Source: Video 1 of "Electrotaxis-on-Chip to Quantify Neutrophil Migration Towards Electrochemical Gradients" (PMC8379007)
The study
The authors built a microfluidic chip with embedded electrodes, in which a central cell-loading chamber is connected by narrow migration channels (10 x 10 µm) to four side reservoirs. They use it to test how dHL-60 cells (human HL-60 leukaemia cells differentiated with DMSO into neutrophil-like cells) respond to electric fields, with or without chemoattractants.

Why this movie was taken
It belongs to the set with an electric field and no added chemoattractant. The applied potential is 600 mV DC (4 V/cm in the methods; the abstract gives other units). Brightfield, 10x objective, unstained cells, fibronectin-coated channels. One panel shows four vertical channels, each with a side branch, between two horizontal compartments. The printed arrow points up from anode (+) to cathode (-). The compartments are not labelled; the lower one is probably the cell-loading chamber, but this is unsure. One image every 6 min; the legend says 8 h, but the printed clock reads about 0 to 5 h in the usable frames. Scale bar 100 µm.

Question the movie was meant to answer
Do the cells move within the channels under this field, and if so, in which direction and when?

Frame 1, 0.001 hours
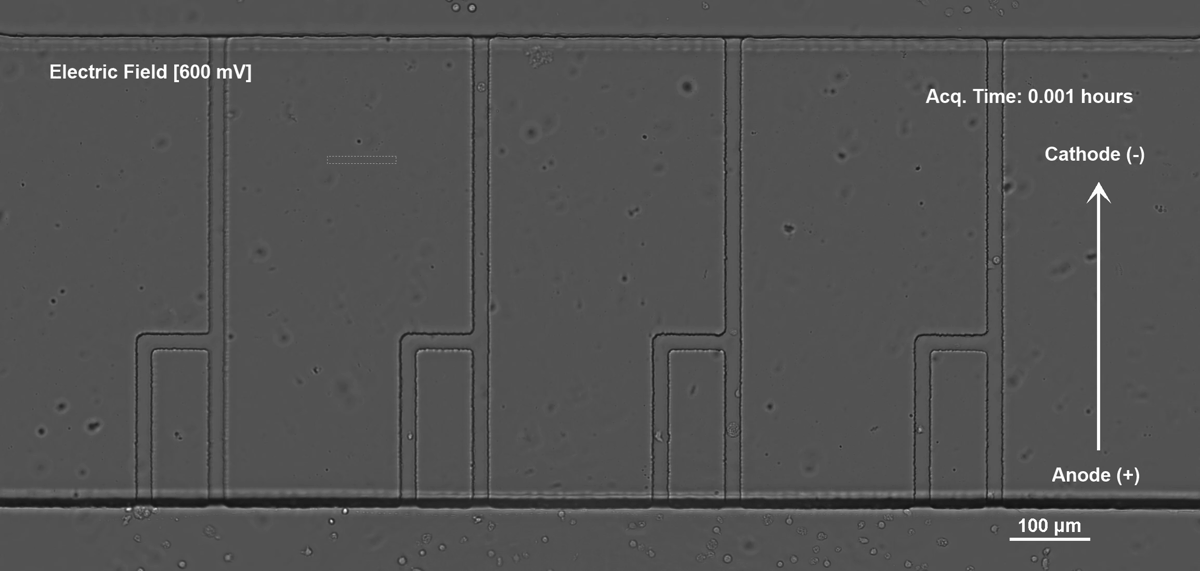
The system is a population of dHL-60 cells, neutrophil-like cells that can crawl through tight spaces, facing fibronectin-coated channels. These look about 19 µm wide here, roughly twice the diameter of a rounded cell (about 10 µm), so two cells could pass each other and a crawler need not touch both walls. In neutrophils generally, Rac-driven actin assembly pushes the front forward while RhoA and myosin contract the rear. A chemoattractant normally orients this polarity. Here none is added, so the experiment asks whether a DC field alone can do so. In other studies, neutrophils and HL-60 cells often move toward the cathode, possibly because the field redistributes charged membrane proteins or biases PI3K signalling. Each main channel and its side branch open into the anode-side compartment and merge on the way to the cathode side, giving cells two routes.

At the start, most cells lie in the anode-side compartment, round and without obvious fronts or tails, as expected of recently loaded, unpolarised cells. Only a few are visible on the cathode side. Some small cells or fragments already occupy the channels, including a round cell above the junction in the rightmost one. Loading flow probably carried them there, so they should not be counted as responders. One still frame cannot show migration; later, sustained crawling with shape change must be distinguished from passive drift by fluid flow or electrophoresis.

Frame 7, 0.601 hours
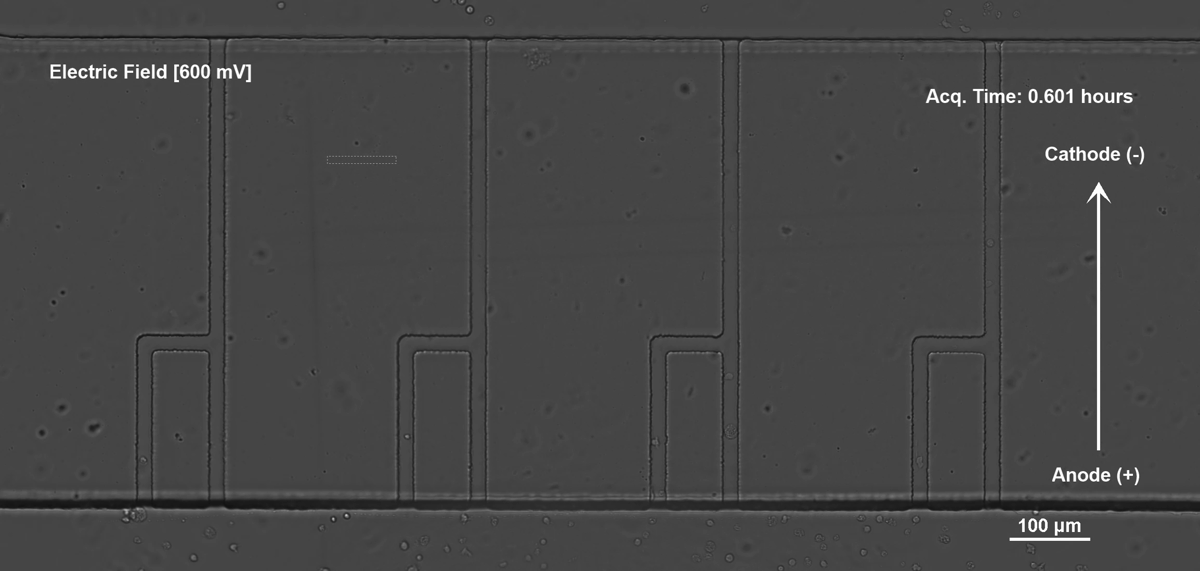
Two different kinds of movement are already present: dHL-60 cells in the rightmost channels crawl anode-ward, while rounded bodies in other channels drift cathode-ward without changing shape. In the rightmost side branch, a rounded cell elongates and moves about 40 µm toward the anode in roughly 25 min, at one point trailing a thin tail on its cathode side, then nearly stops. That front-rear shape suggests actin-driven protrusion with a slowly releasing, myosin-contracted rear. In the main channel beside it, an irregular, shape-changing cell also works anode-ward, then slips back slightly. Its round neighbour shifts about 20 µm cathode-ward within the first 6 min, then stays put without deforming.

In the third main channel, a round body travels about 130 µm cathode-ward beyond the junction at a nearly constant 3.7 µm/min. In the first side branch, another enters from the anode side at about 0.3 h and moves some 40 µm inward at about 2.4 µm/min. Constant speed, roundness and a mid-channel path suggest that slow flow or electroosmosis carries both; in this device that drift runs in the same direction as the expected electrotaxis. So cathode-ward displacement alone is not evidence of migration. Most anode-side cells remain outside, with no collective entry.

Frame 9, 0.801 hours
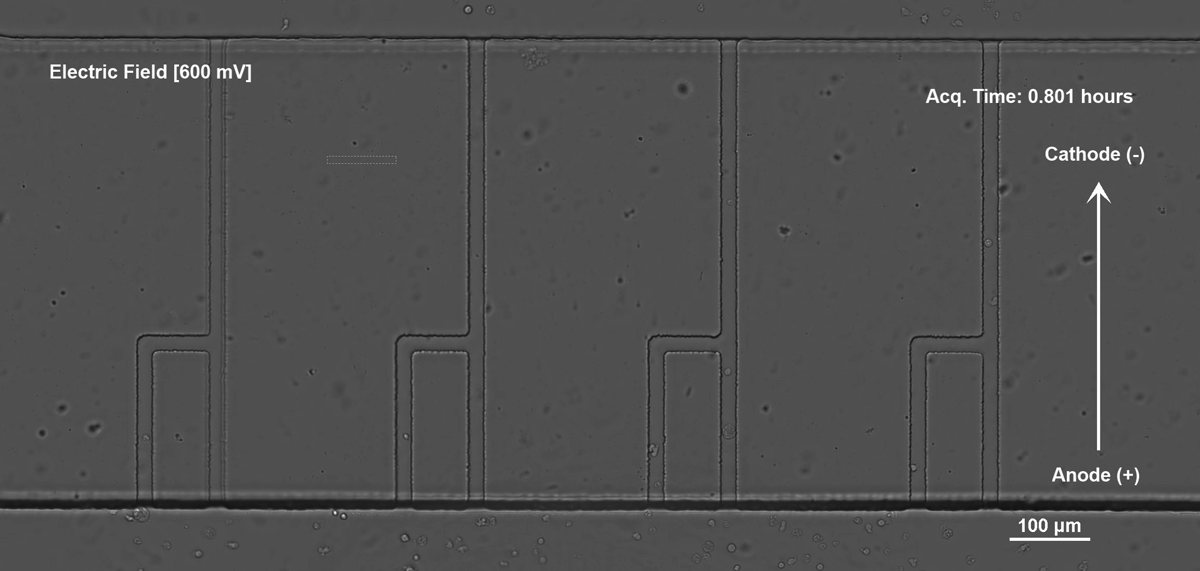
The dHL-60 cells show no shared polarity, while rounded bodies in two units continue to drift cathode-ward. In the third side branch, a body at the anode-side mouth moves about 55 µm inward in 12 min and reaches the cell that has occupied this branch from the start, so the two now touch as one lobed mass; a further round body enters behind them. At about 4.5 µm/min the entrant could be crawling, helped by the flow. In the first side branch, the round body lies about 26 µm further in, at the same steady rate and shape as before, so passive transport explains it better than crawling.

In the rightmost main channel, the irregular cell shifts to the opposite wall, then moves about 20 µm toward the anode with a changed shape, so wall adhesion and actin-driven crawling fit well. Its round neighbour stays put; it may be stuck, or this channel may have little flow. The side-branch cell advances about 10 µm anode-ward, then becomes compact against the wall and stalls, perhaps retracting its protrusions before repolarising.

Most anode-side cells remain outside, so individual polarity probably still outweighs any directional bias from the field.

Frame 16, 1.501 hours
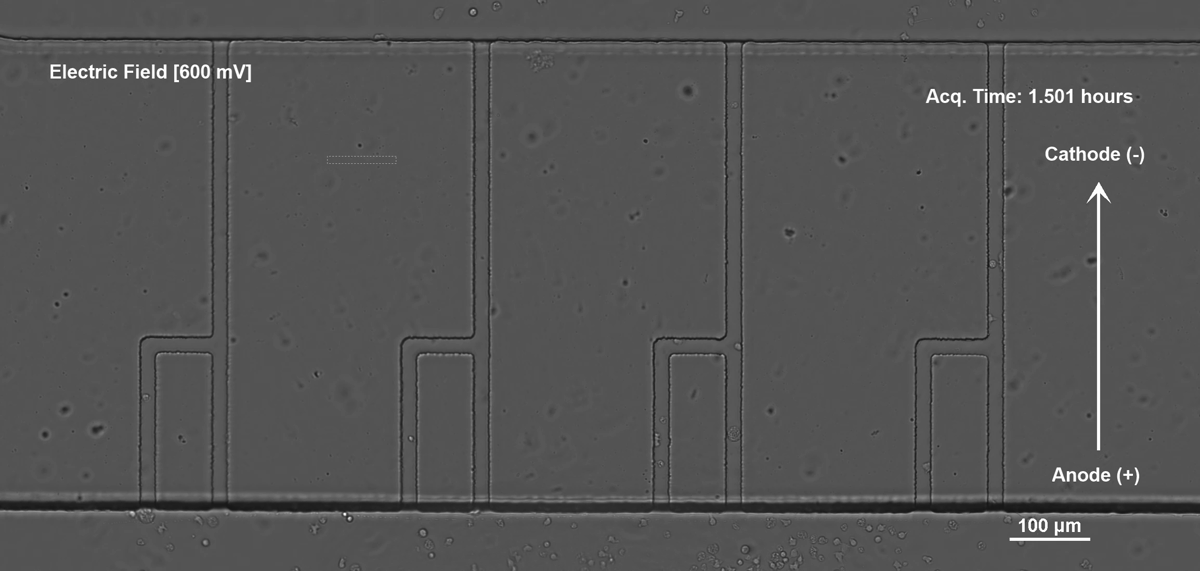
One dHL-60 cell begins a clear cathode-ward run while others reverse under the same constant field, so polarity is still set cell by cell. In the third side branch, a cell leaves the touching pair at about 0.9 h, crosses from wall to wall, rounds the bend and enters the cross-arm by 1.5 h, covering about 150 µm at roughly 4 µm/min. It overtakes a round body that drifts up the same branch at about 1.8 µm/min, so it is crawling and not merely carried.

In the rightmost side branch, the stalled cell crawls about 70 µm toward the cathode by about 1.2 h, then elongates and returns almost to its start at 3-4 µm/min, probably by collapsing its actin-rich front and building another at the old rear. Beside it, the irregular main-channel cell also swings anode-ward, cathode-ward and back. A further irregular cell appears cathode-ward of the round one at 1.3 h. When what is probably this cell draws level, the long-stationary round cell shifts about 20 µm anode-ward without deforming, perhaps nudged or carried by brief flow.

The round body in the first side branch moves another 55 µm cathode-ward, probably by drift. Most anode-side cells remain outside, so one directed run is not population electrotaxis.

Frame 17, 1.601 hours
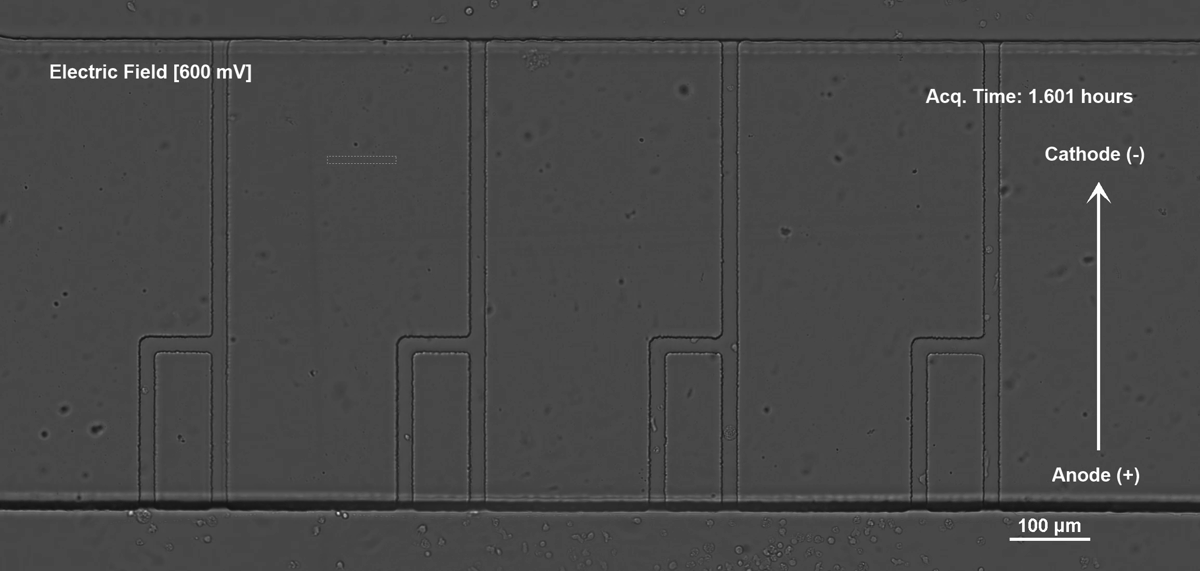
A dHL-60 cell has probably just entered a channel from the anode-side compartment. A thin body about 35 µm long now hugs the wall of the rightmost main channel, near its mouth, where only a small object sat at the opening before. If they are the same cell, it crawled roughly 50 µm cathode-ward in 6 min, a fast but plausible neutrophil speed, with its stretched shape suggesting a protruding front and adherent rear.

Further along, an elongated cell slides about 30 µm anode-ward along the wall, while the round cell beside it returns about 18 µm cathode-ward, undeformed. These opposite movements weaken the earlier suggestion of brief flow; contact or local displacement of fluid by the passing cell fits better. The irregular cell near the junction rounds up and stays put, and the side-branch cell moves about 14 µm anode-ward.

In the third side branch, a lobed cell elongates and shifts about 20 µm cathode-ward, hardly more than the 15 µm covered by two round bodies beside it, so drift may explain most of its advance. Its former neighbour crawls about 25 µm further along the cross-arm toward the junction. One probable entry and one continuing run among mixed directions do not establish electrotaxis.

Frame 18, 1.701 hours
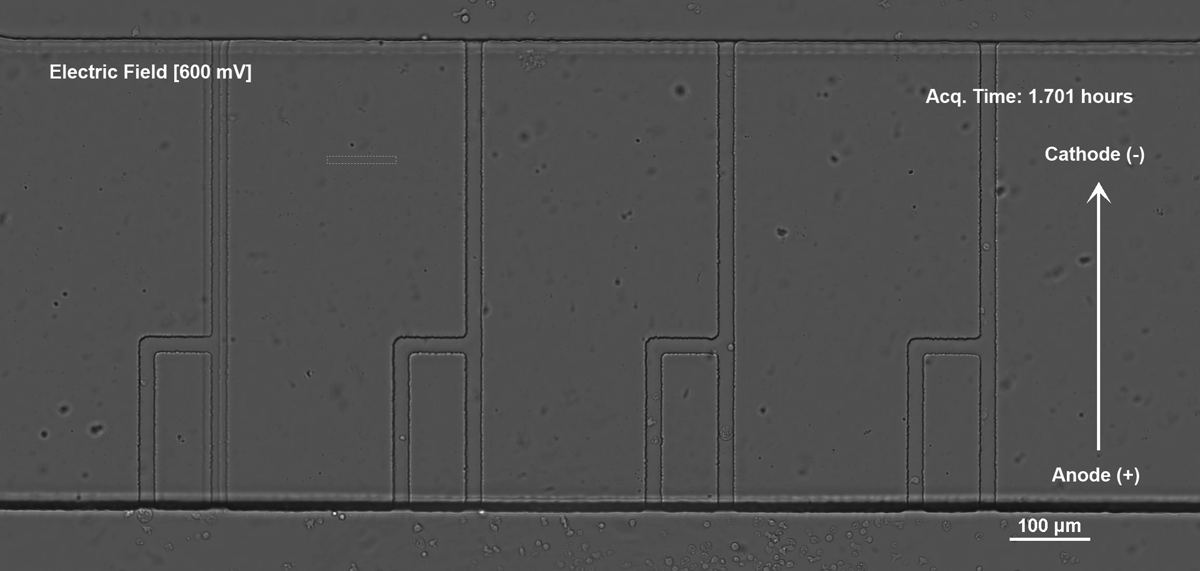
The probable new entrant in the rightmost main channel is now clearly crawling cathode-ward, while two dHL-60 cells further along still work against that direction or linger. The entrant leaves the mouth region, advances about 60 µm in 6 min and shortens from a stretched body to a rounder one with a small trailing piece on its anode side. About 10 µm/min is fast for these cells but plausible, and the shortening fits release and retraction of an adherent rear as the front moves on.

Nearer the cathode, the elongated cell leaves its wall and two bodies now lie almost touching just above the junction. The crawler has probably moved 30-50 µm anode-ward to join the irregular cell, depending on which body is which. The round cell, now left behind, shifts only about 4 µm. Its stillness once its neighbour has gone supports contact or local fluid displacement, rather than steady flow in this channel, as the cause of its earlier jumps.

In the third unit, the runner reaches the end of the cross-arm, about 30 µm further, where a rounded cell rests on the far wall of the junction. Most anode-side cells remain outside, so no collective electrotaxis is evident.

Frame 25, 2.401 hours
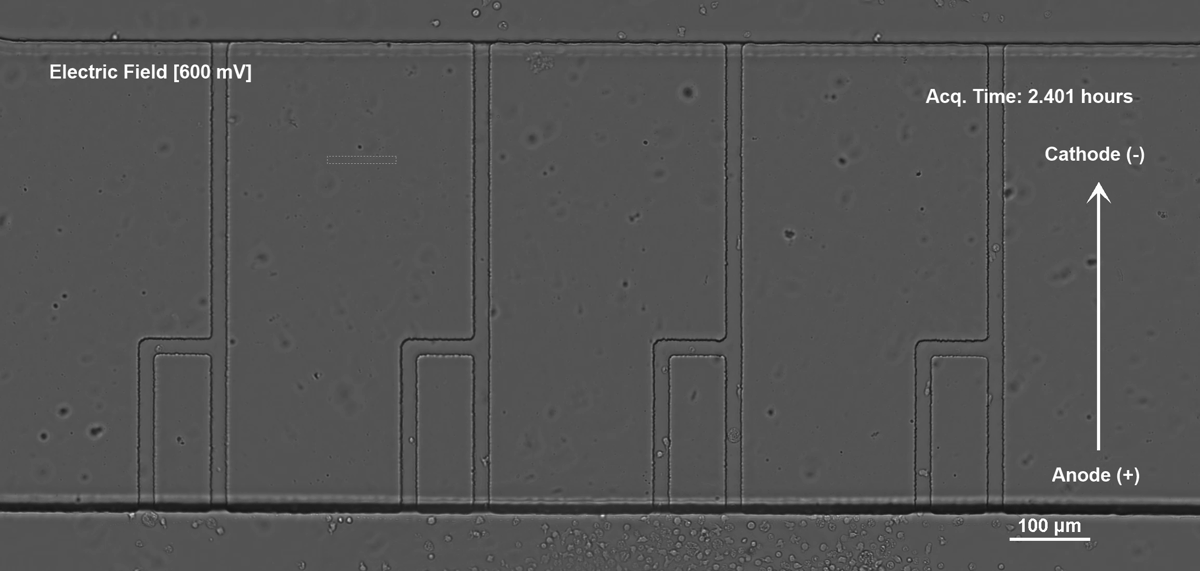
Three dHL-60 cells meet at the junction of the rightmost channel and leave by three different routes, so the field still does not dictate their choice. By about 2.0 h, the two cells above the junction have crawled anode-ward, while the new entrant has advanced another 70 µm or so cathode-ward. They crowd together, so identities are lost. Afterwards, one crawls cathode-ward at roughly 6-7 µm/min to reach the round cell, another returns anode-ward in the main channel, and the third stretches around the bend and heads anode-ward in the side branch. Contact at the junction may have reset actin-rich fronts, or cells may simply have chosen open paths.

In the third unit, the runner probably passes the cell resting at the junction and continues cathode-ward up the main channel, about 140 µm in 42 min, alternating between walls. The resting cell then leaves in the opposite direction along its wall. In the second main channel, a cell enters at about 1.9 h, crawls some 60 µm inward, then backs about 50 µm toward the mouth. So unconstrained choice, persistence and reversal coexist. From about 2.2 h more cells also gather in the anode-side compartment outside the second to fourth units, raising the supply of possible entrants.

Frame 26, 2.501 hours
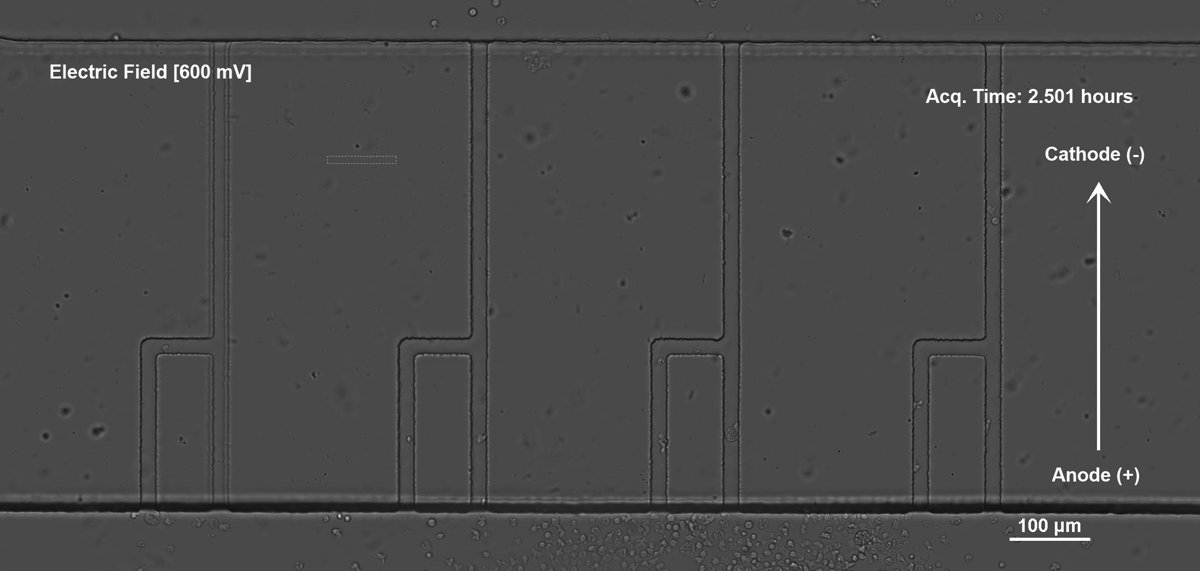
The dHL-60 cells remain motile without a shared direction, though three now crawl cathode-ward. In the rightmost channel, the crawler that had reached the round cell passes it and ends about 55 µm nearer the cathode, if identities hold, at roughly 9-10 µm/min. The round cell shifts about 30 µm the same way without obvious deformation. It again moves as a neighbour passes, so pushing or brief adhesion probably displaced it. A local flow pulse remains possible.

Meanwhile, the other two cells from the junction continue anode-ward: one travels about 35 µm along the main-channel wall and narrows on its anode side, while the side-branch cell shifts about 20 µm, crosses to the opposite wall and becomes lobed. Actin-driven crawling fits these shape changes and opposite directions better than flow along the channels.

In the second main channel, the entrant turns again, spreads and moves about 28 µm cathode-ward, so its retreat was only an oscillation. In the third, the runner advances about 30 µm cathode-ward while the cell that left the junction slides about 45 µm anode-ward along the wall. The field still imposes no common polarity.

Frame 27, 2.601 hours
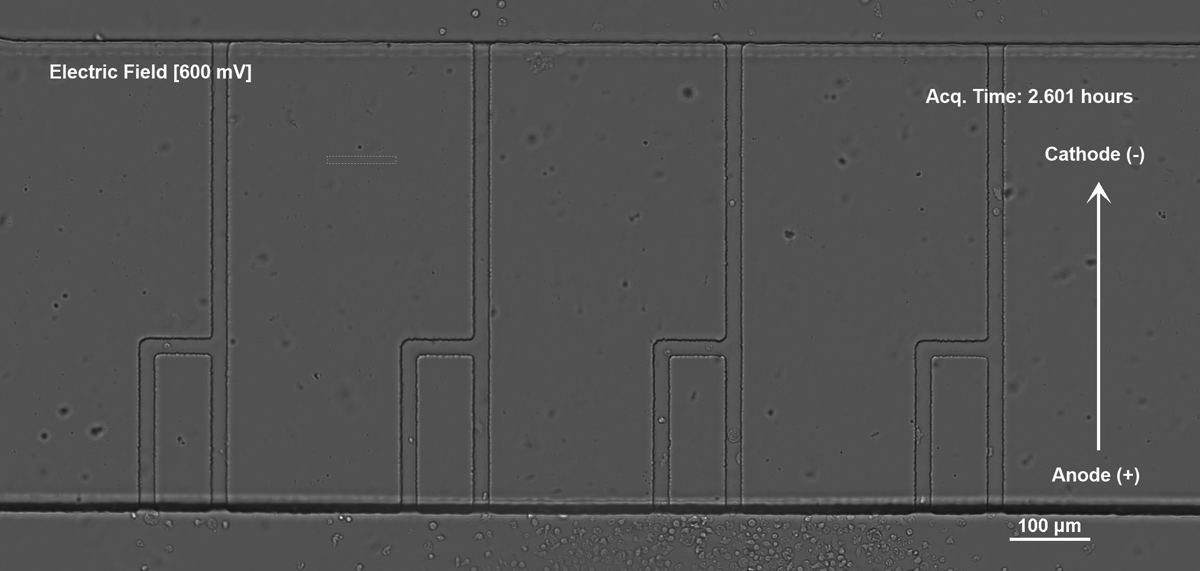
Three dHL-60 cells in the lower part of the rightmost channel now crawl toward the anode, against the expected cathode-ward response. The main-channel cell advances about 30 µm and shortens from a stretched body to a compact one, as if it has pulled in its adherent rear. In the side branch, the lobed cell elongates along the outer wall and shifts about 37 µm; a second cell nearer the anode moves a similar distance and reaches the mouth, perhaps about to leave.

The two side-branch cells move equally far, so weak local flow may contribute. Their shape changes and speeds of 5-7 µm/min still fit crawling, and past the junction the round cell shifts about 11 µm the other way. The irregular cell that passed it crawls about 20 µm further cathode-ward and spreads mid-channel, so opposite polarities coexist in one unit.

In the third side branch, the clustered cells separate into two bodies, one about 30 µm nearer the cathode. In the main channels, the third unit's runner and the second unit's entrant advance about 15-20 µm cathode-ward, while the wall-hugging cell in the third continues anode-ward by about 37 µm. Most anode-side cells remain outside, so directional bias is still not evident.

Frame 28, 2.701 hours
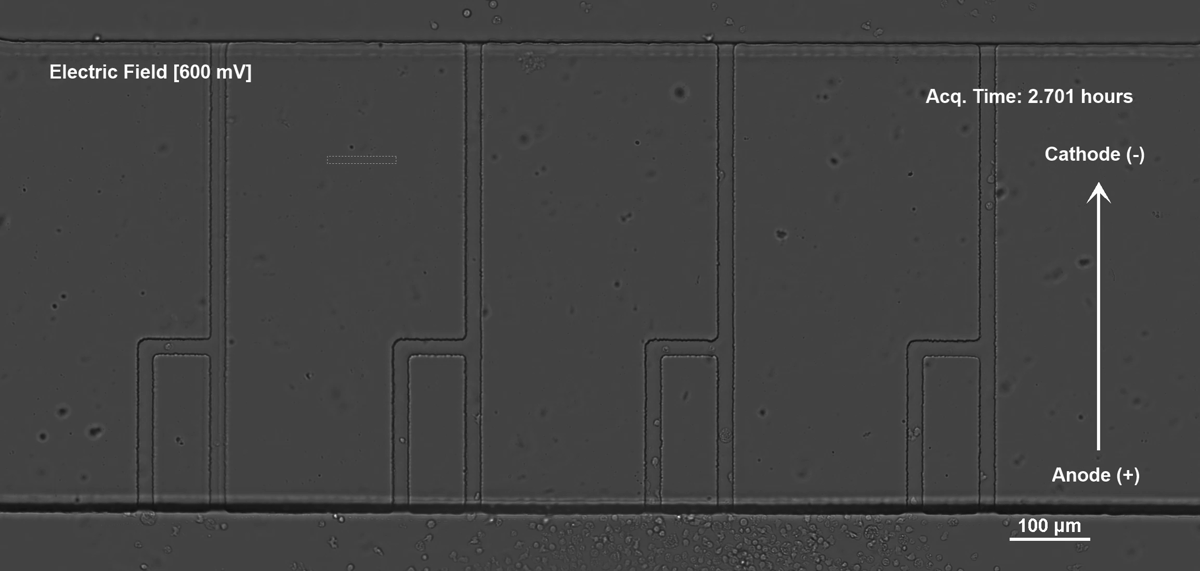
The dHL-60 cells are again acting individually, and the field has not stopped one from crawling toward the anode. In the rightmost main channel, the compact wall-hugging cell moves a further 30 µm anode-ward, at about 5 µm/min, and becomes small and lobed. Its side-branch neighbour stops, swings from the outer wall across most of the channel and rounds into a lobed mass, probably retracting one front before building another. The cell at the branch mouth has not left.

With both side-branch cells halted, the weak flow suggested earlier now looks less likely, although the spread cell could partly plug that branch. Nearer the cathode, the irregular cell crawls another 19 µm cathode-ward and extends a thin process ahead of it, while the round cell behind creeps about 7 µm the same way, undeformed.

In the third main channel, the runner advances about 35 µm cathode-ward, continuing the most persistent cathode-ward track so far. In the second main channel, the entrant moves only about 11 µm in that direction. These runs show that a cathode-ward front can be stable in individual cells, but most anode-side cells remain outside.

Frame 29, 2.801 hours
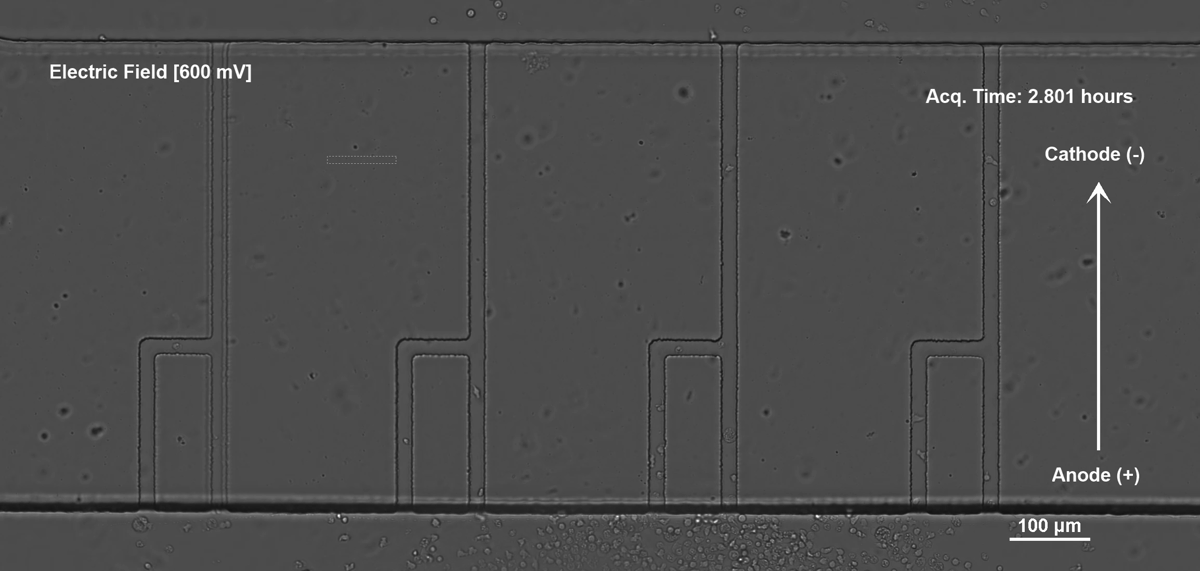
The dHL-60 cells still choose directions individually, but two show clear cathode-ward crawling. In the second main channel, the entrant is now elongated and about 30 µm deeper. In the rightmost main channel, the irregular cell lies about 24 µm nearer the cathode and is stretched across the passage, now some 50 µm ahead of the round cell, which barely moves. Adhesion and actin-driven protrusion fit this contrast better than flow.

In the rightmost side branch, the lobed mass has been replaced by two spread cells about 45 µm apart. It was probably two touching cells, not one repolarising cell as the last note suggested, and they have separated in opposite directions. Alternatively, the mouth cell crawled inward and another took its place.

In the main channel beside it, the small anode-ward cell rounds up and stalls. A body now appears at that channel's mouth, though sharper focus may have revealed it. The third unit's runner pauses after its long advance. Collective electrotaxis is still not evident.

